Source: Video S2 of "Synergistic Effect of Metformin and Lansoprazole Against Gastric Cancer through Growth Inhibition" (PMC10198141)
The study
The authors treat the human gastric cancer cell line AGS, in medium with 5 mM glucose, with metformin (a type 2 diabetes drug), lansoprazole (a proton pump inhibitor used for acid reflux), or both, and test growth, cell cycle and cell death.

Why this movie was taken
To watch living cells in real time during treatment. Four labelled panels: Control (top left), Lansoprazole 10 µM (top right), Metformin 1 mM (bottom left), L + M, both drugs (bottom right). Cells were seeded at 5000 per well in a 6-well plate, incubated overnight, and placed on a HoloMonitor M4 holographic microscope after the drugs were added. No dye or fluorescent marker is mentioned; the colours appear to be false colour from the holographic image, with no colour key given. The methods state one image every 20 min for 72 h; whether the movie shows all of it is not stated. No clock or scale bar is visible. The caption text below the panels is part of the frame.

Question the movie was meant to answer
How do cell number, growth and appearance change over time in each of the four conditions, and do the conditions differ?

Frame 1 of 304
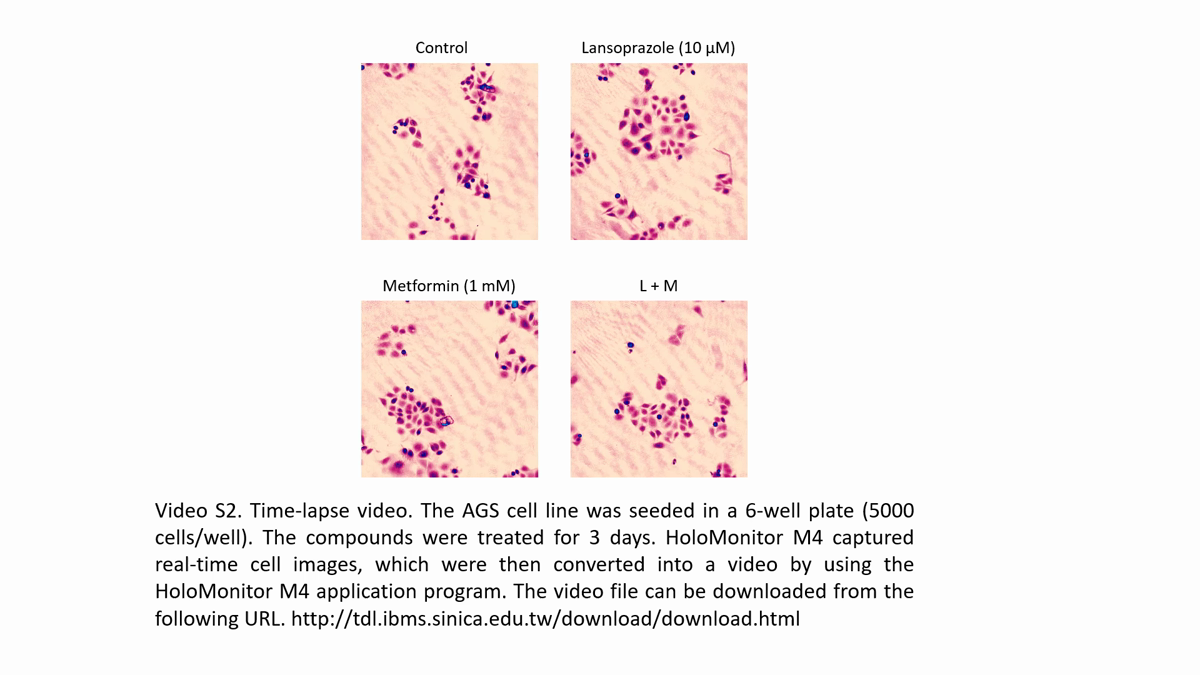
AGS cells are gastric adenocarcinoma epithelial cells that attach, spread, crawl and divide, normally about once a day, building up islands. In other work, metformin restrains mitochondrial complex I: cancer cells then proliferate more slowly while glucose is present and die when it is removed [PMC4017650], so they lean on glycolysis, fed here by a modest 5 mM glucose. Glycolysis also loads cells with acid, and lansoprazole, which blocks the gastric proton pump, hindered proton export in breast cancer cells, though at 20 µM or more [PMC10673543]. The pairing therefore probably tests whether cells can survive a squeeze on both energy and acid handling.

At this first frame, cells in all four conditions look viable: most are flattened, polygonal or spindle-shaped, and grouped in islands with open substrate around them. Contrast probably follows optical thickness, so the few compact, dense round cells in every panel could be in mitosis, loosely attached or dying; one frame cannot separate these. Islands of dozens of cells are too large to have come from single cells overnight, so they probably began as clumps or cells that gathered. The lansoprazole and metformin fields start with roughly 80 cells each, the control and combination with just under 60, so each population must be judged against its own start. No drug effect is evident yet.

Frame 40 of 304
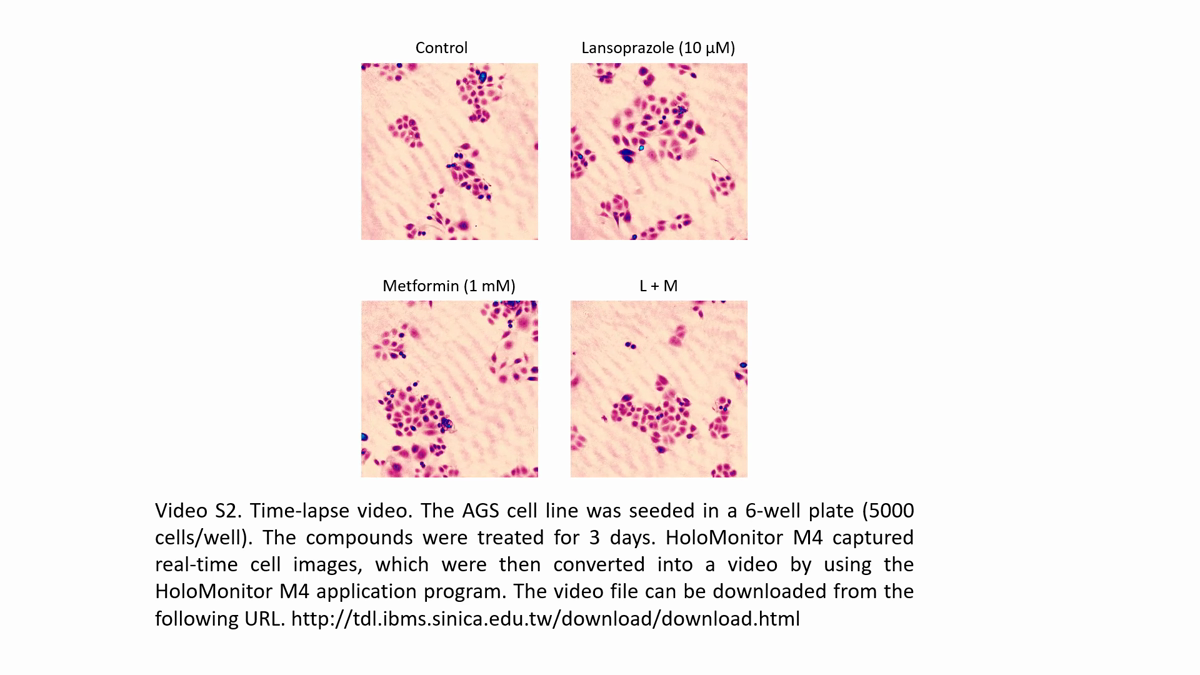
AGS cells in all four conditions remain alive and mobile, and at least some still enter division despite treatment. The clearest case is under both drugs: the lone compact cell above the main island becomes denser, then is replaced by two smaller bodies side by side, which remain as a pair, as expected of daughter cells. In the large lansoprazole island, several cells round up and thicken, then small, dense paired bodies appear nearby, so these were probably mitoses too. This settles part of the earlier ambiguity: some round cells are dividing, though others could still be detaching or dying.

In the control, dense round cells in the small left-hand island flatten and join their neighbours in a tight epithelial patch, probably by spreading and strengthening cell–cell adhesion. Islands grow only modestly, with no clear drug-specific slowing or wave of death. Any energy or acid stress has therefore not yet visibly stopped the cycle, perhaps because cells still have reserves or had already committed to division.

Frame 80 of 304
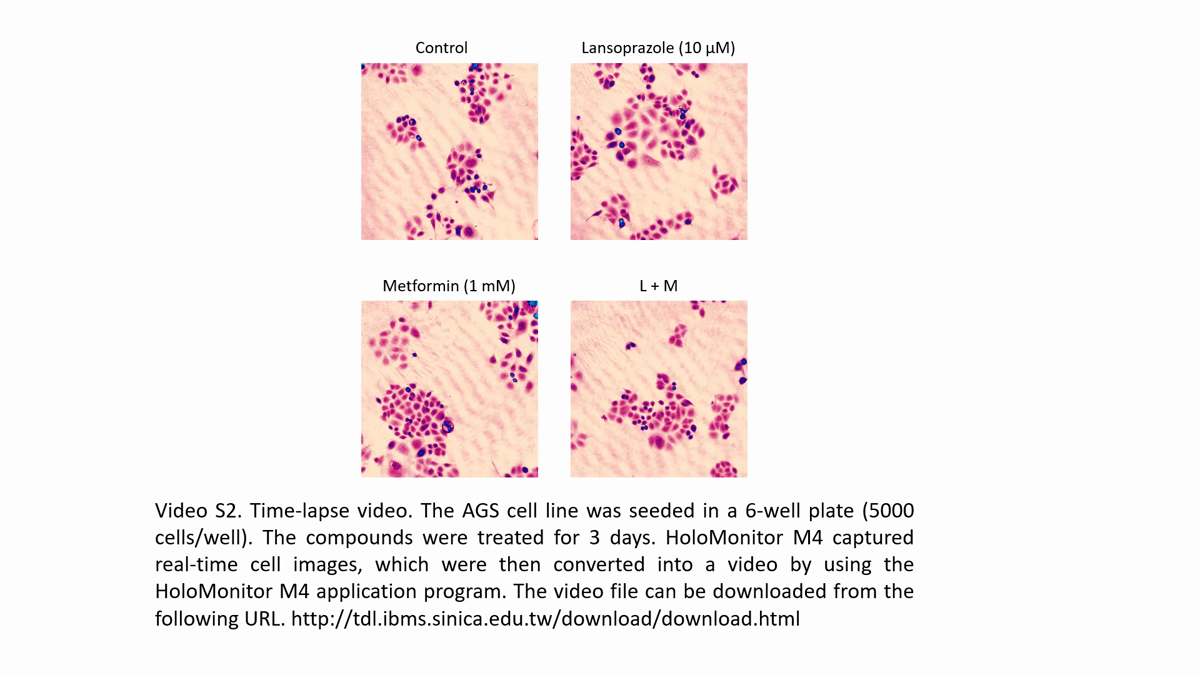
AGS cells keep cycling in every condition, so neither drug nor the pair has yet imposed a visible growth arrest. In the control's middle island, a cell rounds into a very dense body, becomes two bodies side by side, then gives way to flat neighbours, the full course of a mitosis. Under both drugs, a burst of division runs through the main island late in the interval: several single round cells turn into close, small pairs within a few frames. That direct sequence fits mitosis better than shrinkage or slow respreading under stress.

The large islands now differ in texture. Many lansoprazole-treated cells become broader and thinner, suggesting stronger spreading or cell enlargement, whereas the metformin island packs more tightly as cells are added. With one field each, local crowding could explain this as well as the drugs.

The isolated pair under both drugs grows pointed edges and thins a little, so both daughters attach, but they stay smaller and denser than island cells. They may adhere poorly, be stressed, or simply spread slowly without neighbours.

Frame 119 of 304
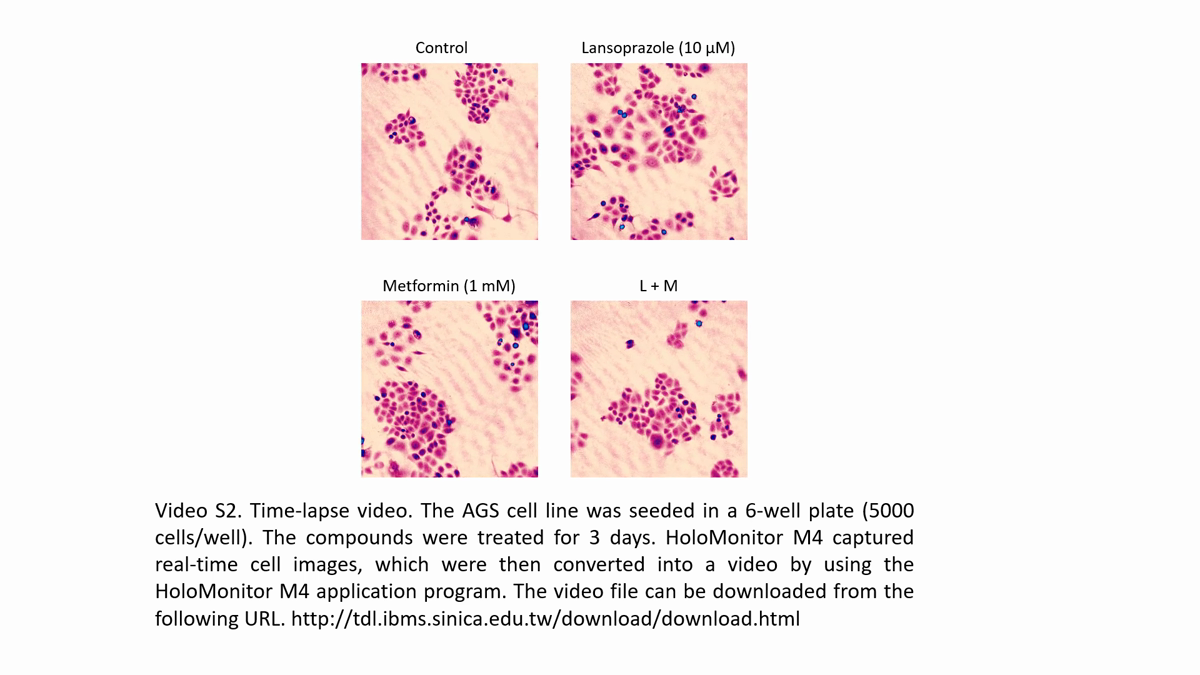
AGS cells are finishing divisions and respreading in all four conditions, so the drugs still have not stopped adhesion or the cycle. Under both drugs, most of the small, dense cells inside the main island flatten early in the interval into ordinary polygonal neighbours, as surviving daughters do, and new pairs form there. The isolated pair nearby stretches into paler, pointed cells, then draws back together into a compact doublet, so it can attach and move but does not hold a spread shape. Cover under both drugs rises by about a fifth, much as under either drug alone, against about a third in the control.

Lansoprazole-treated cells loosen and migrate outward until the big island meets the groups beside it, while new dense round cells, some paired, keep appearing, probably mitoses. Growth and crawling both contribute, so spread area alone would overstate proliferation. In metformin, a ring-like clump at the main island's edge collapses into a smaller dense remnant, probably dying, vacuolated material, while the island around it expands.

Control cells fill in their upper island as a fairly even epithelial sheet. No condition shows a wave of death.

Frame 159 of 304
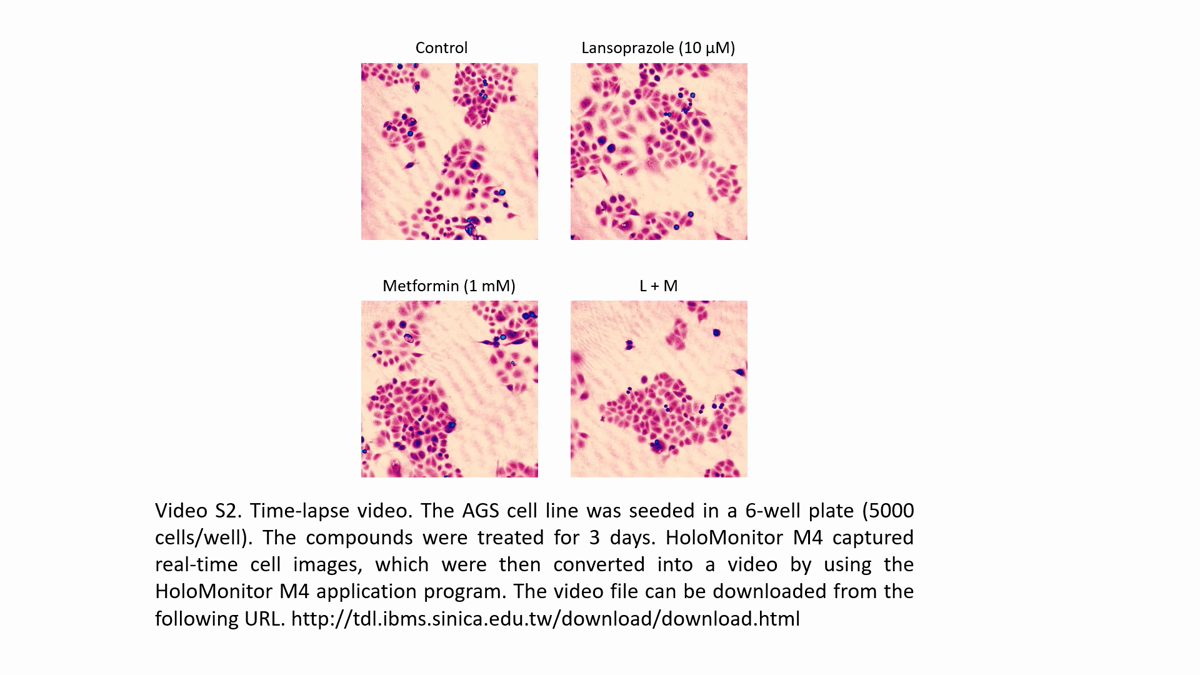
AGS cells under both drugs are still dividing at mid-movie. Round cells and close pairs appear repeatedly across their main island, then flatten among their neighbours, and cover grows by about a quarter, near the control's 30% and slightly ahead of either drug alone. Division plus crawling probably fills the island in. Its right flank briefly touches the neighbouring group, but a narrow gap is open again at the end. The isolated doublet stays compact, so its poor spreading has not become general.

Control cells at the lower island loosen and scatter into the open substrate while dense bodies collect among them, some probably mitotic. The most conspicuous object near the bottom is largely one big, granular, probably vacuole-filled cell that flattens, stretches and crawls, so it is alive, whatever the smaller bodies beside it are. Loosening is therefore not specific to lansoprazole, although that field still has the broadest, most separated cells, alongside a tightly packed right-hand part.

Metformin-treated cells keep their main island compact. In the upper-right cluster, bright round bodies give way to dense, elongated cells, suggesting that some reattach or stretch rather than die. No condition yet shows net cell loss.

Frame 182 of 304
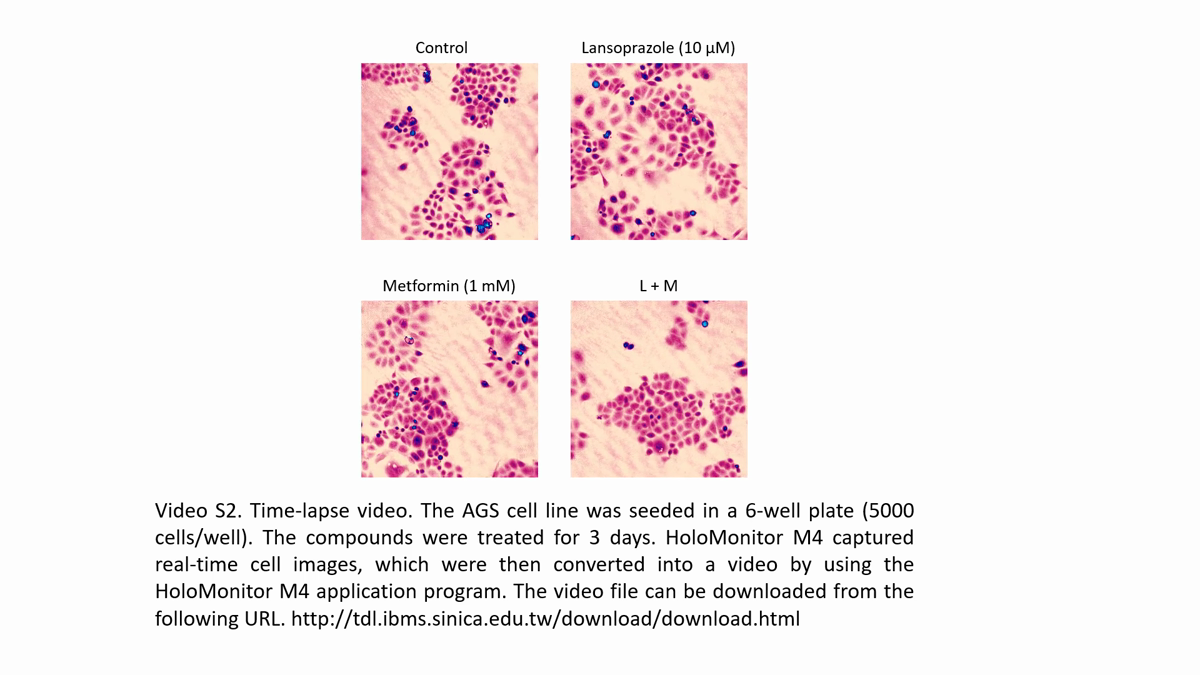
Under both drugs, AGS cells seem to be dividing less often while surviving and still spreading. Early in the interval the main island holds several dense, round bodies; later one cell near its centre rounds and pairs, and by the end almost all cells are flat. Cover nevertheless rises by about 14%, close to the control's 17% and above the roughly 7% of either single drug, so growth has not stopped. Fewer rounded cells without loss of flat ones fits slower cycling better than death, perhaps because energy stress holds cells before mitosis, though a lull between division waves in a small field could look the same.

Control cells fill gaps in the lower island. The big vacuolated cell near the bottom rounds up and brightens, then splits into two adjacent bodies at the very end, as expected of a giant cell dividing rather than dying. Lansoprazole-treated cells keep producing transient round bodies, probably divisions, among broad, thin neighbours, but one becomes bright and sheds fragments, a probable death. Metformin-treated cells show dense bodies, some paired, inside the main island while the upper-right cluster spreads, so metformin alone has not visibly stopped division.

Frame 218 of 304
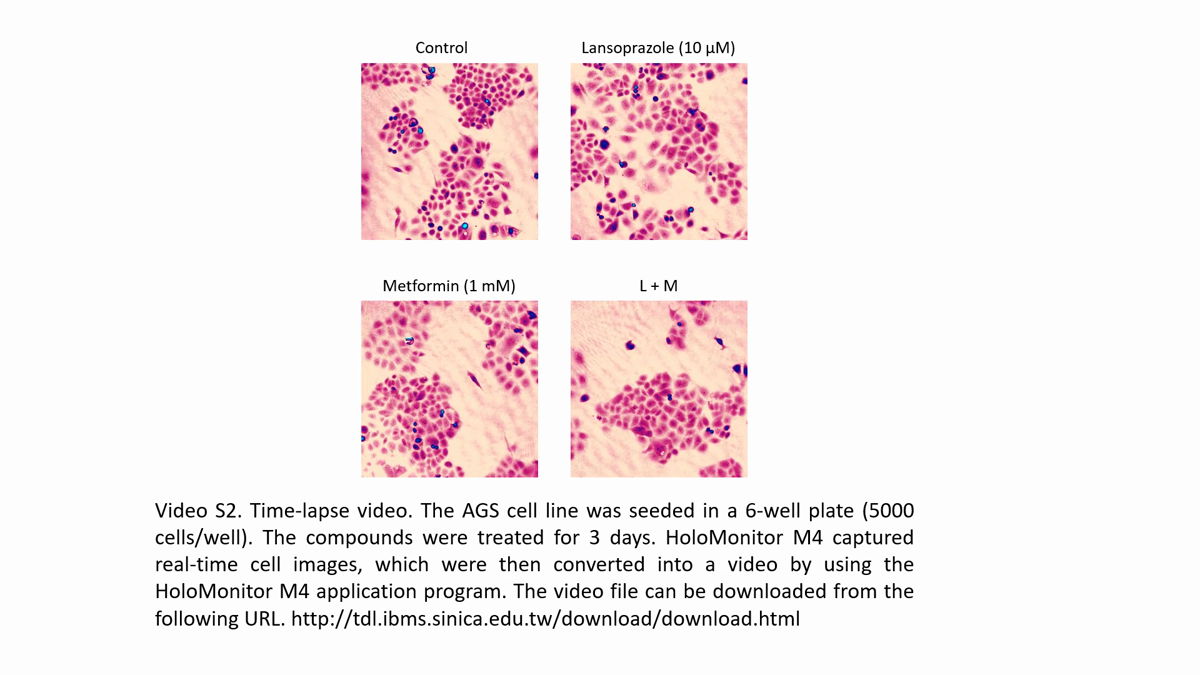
AGS cells under both drugs now approach a growth plateau without stopping division outright. Their cover gains only about 5% and is flat by the end, while a few dense bodies, including a close pair in the main island's right flank, still appear. That fits slowed cycling or a lull better than the strict block before mitosis I suggested. The isolated doublet closes into almost one outline and does not spread. Near the upper group, a bright round body is replaced by a dense spindle cell with long processes, probably a loose cell reattaching.

The control, up about 17%, offers a useful comparison: a lone cell below the left island rounds, becomes two bodies, then gives flatter cells, as a normal division should. The two bodies left by the big vacuolated cell at the bottom also separate, spread and crawl as two granular cells, which confirms a division there.

Lansoprazole-treated cells keep producing dense bodies, some paired, as they fill the gaps, yet one loose cell breaks up among small fragments, a probable death. Metformin-treated cells still round up within their compact island, and a lone cell stretches into a migratory-looking spindle, but their cover also gains only about 5%, so metformin alone is probably slowing growth.

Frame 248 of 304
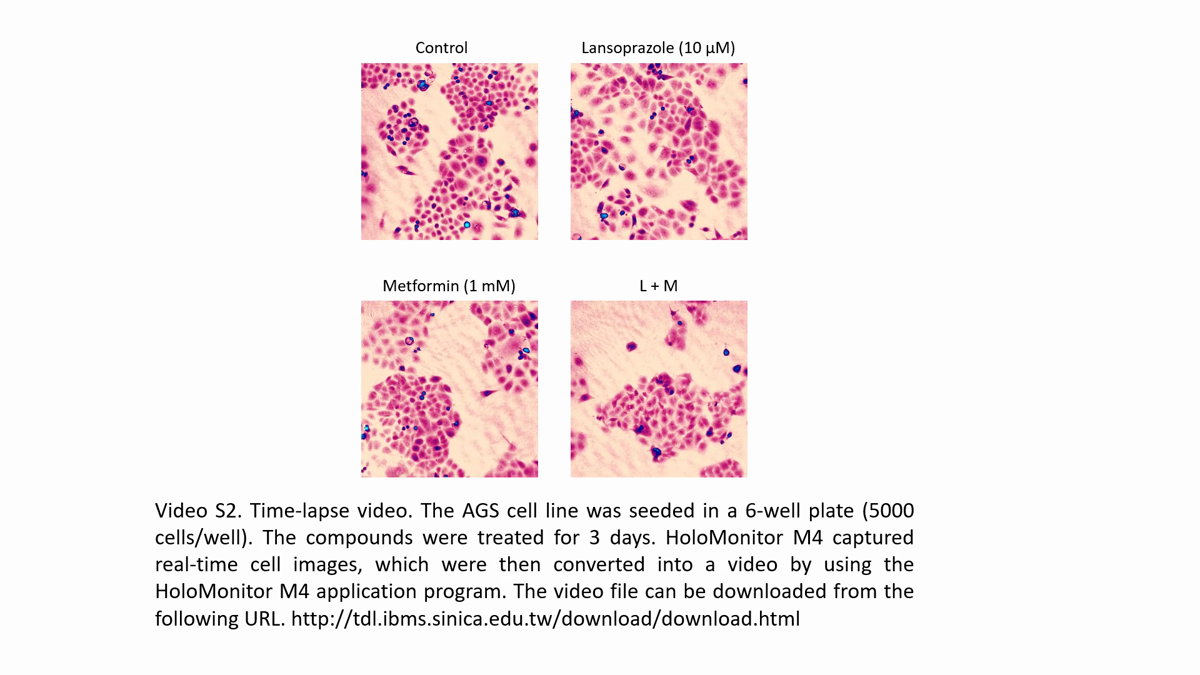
AGS cells under both drugs begin a slow decline. Their main island keeps its outline, but many cell bodies draw in, leaving paler borders, and cover across the field slips by about 7%. Cell number does not rise, so mild contraction under energy or acid stress fits better than tighter packing from division. Dense bodies in the right flank and at the upper edge mostly persist instead of respreading. The giant flat cell at the lower edge contracts into one bright ball, holds that form for much of the interval, then turns lumpy without producing two daughters, which suggests a failed division or death. The isolated body above widens and thins slightly, so it is probably not inert.

Lansoprazole alone clearly still permits division: a large dense cell near the left side rounds up, brightens, becomes two adjacent bodies, and then loses that density as the daughters spread. A cell in its lower group instead breaks into fragments. Control cells round up in their left and upper islands as the population expands by a further 17%. With metformin, the lone spindle contracts and re-extends as it crawls, while total cover hardly changes. A persistent ring-like body in the upper-left group is more likely a dying or detached cell than a mitosis.

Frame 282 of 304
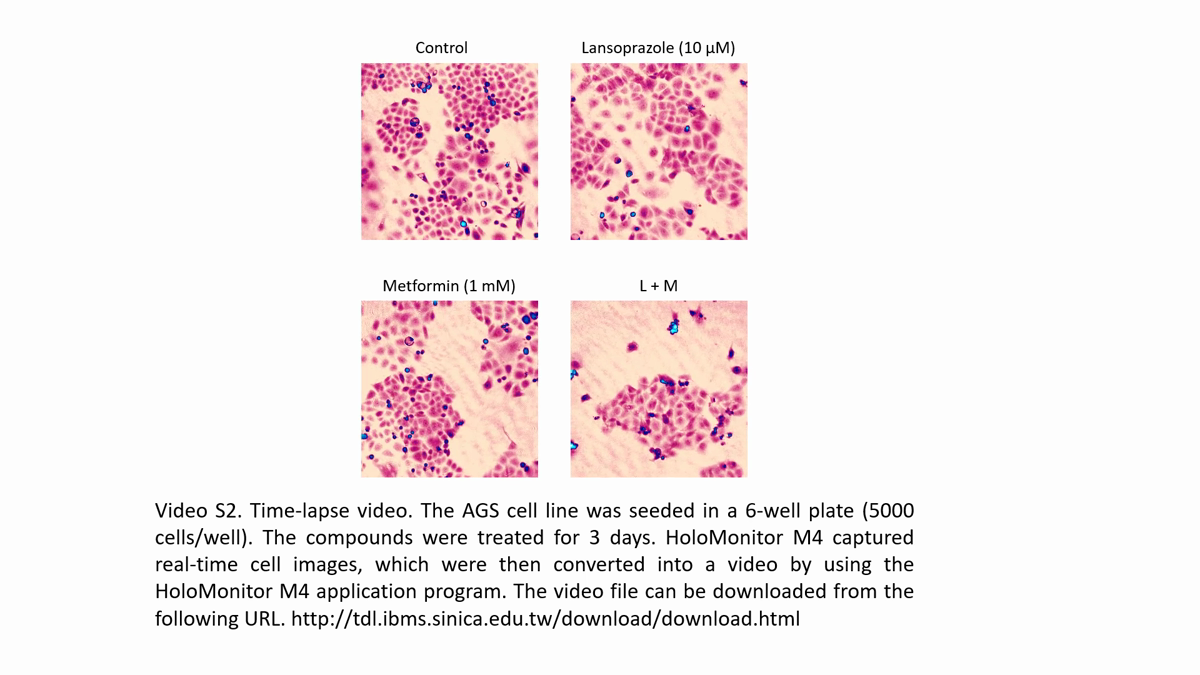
AGS cells under both drugs are now being lost quickly, most abruptly in the small outlying groups; their cover falls by about a sixth. The little flat group above the main island contracts cell by cell early in the interval, then collapses within about ten frames into a bright, irregular clump that never respreads. Small clusters at the left border collapse in turn, and more dense bodies collect in the island's thinning right flank and upper edge. Irreversible collapse without paired daughters fits death or detachment better than mitosis. Most of the island core stays flat and joined; perhaps neighbour contacts protect it while sparsely connected cells exhaust their energy or acid-handling reserves first, though this movie cannot test that.

Lansoprazole-treated cells remain broad and adherent, and their dense upper clump largely disperses, leaving fewer rounded cells, but their cover no longer grows. In metformin, dense bodies nearly double late in the interval; many stay put without pairing and flattening, so some are probably dying, while cover and the lower-right group hardly change. Control cells still expand by about 13%. Most of their dense bodies are brief and several become pairs, as in division, though a few persist, so rounding alone is not drug-specific.

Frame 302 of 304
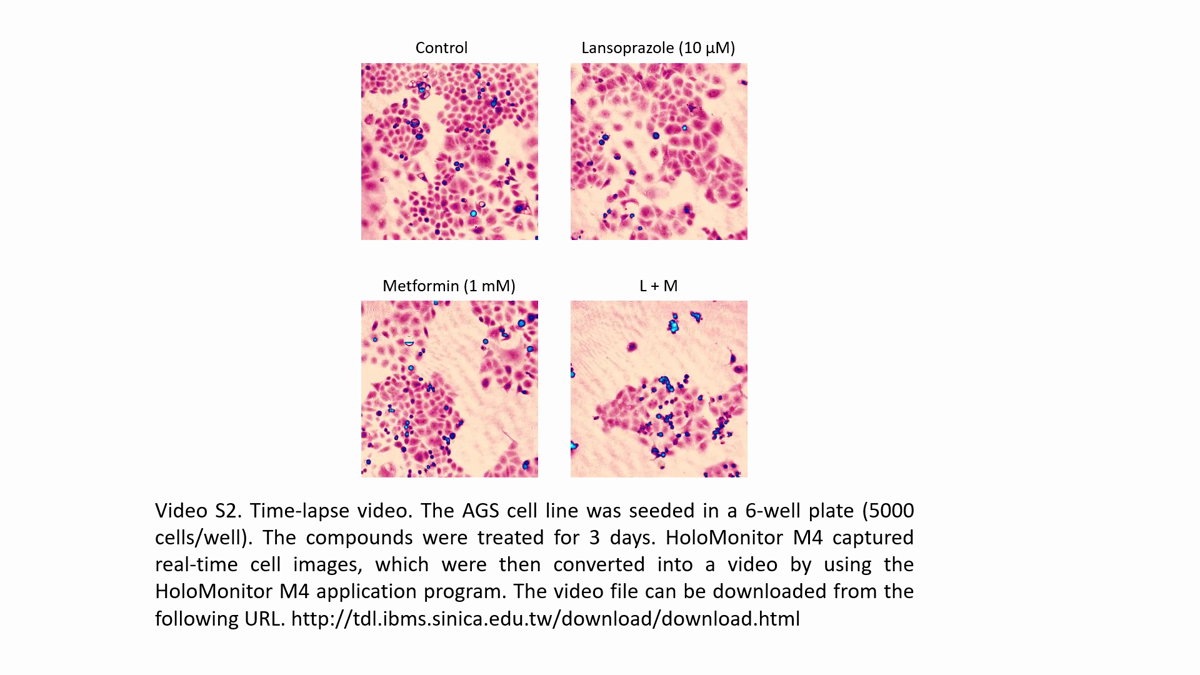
AGS cells under both drugs are now being lost from within the main island, not only at its fringes. Dense, rounded bodies multiply through its centre and right flank while the flat cells around them thin out and the lower margin recedes, and cover falls by a further eighth or so. Few form clear pairs, so death or detachment fits better than a burst of mitosis, although the newest bodies have had no time to respread. Even the small flat group at the lower border gains a few dense bodies. This weakens my idea that neighbour contacts protect the core. The late onset suggests gradual exhaustion, perhaps as glucose runs down and acid builds up, but the movie measures neither. The collapsed outlying clumps never recover.

Metformin-treated cells keep their already raised number of dense bodies without adding many more, and their island holds its area, so any loss is milder. Lansoprazole-treated cells stay broad and attached, with scattered rounding and a few cells breaking into fragments. Control cells still expand and divide: a large cell at the scattered right-hand edge rounds up and becomes two. The combination thus ends as the only clearly shrinking population, in one field per condition with unequal starts.

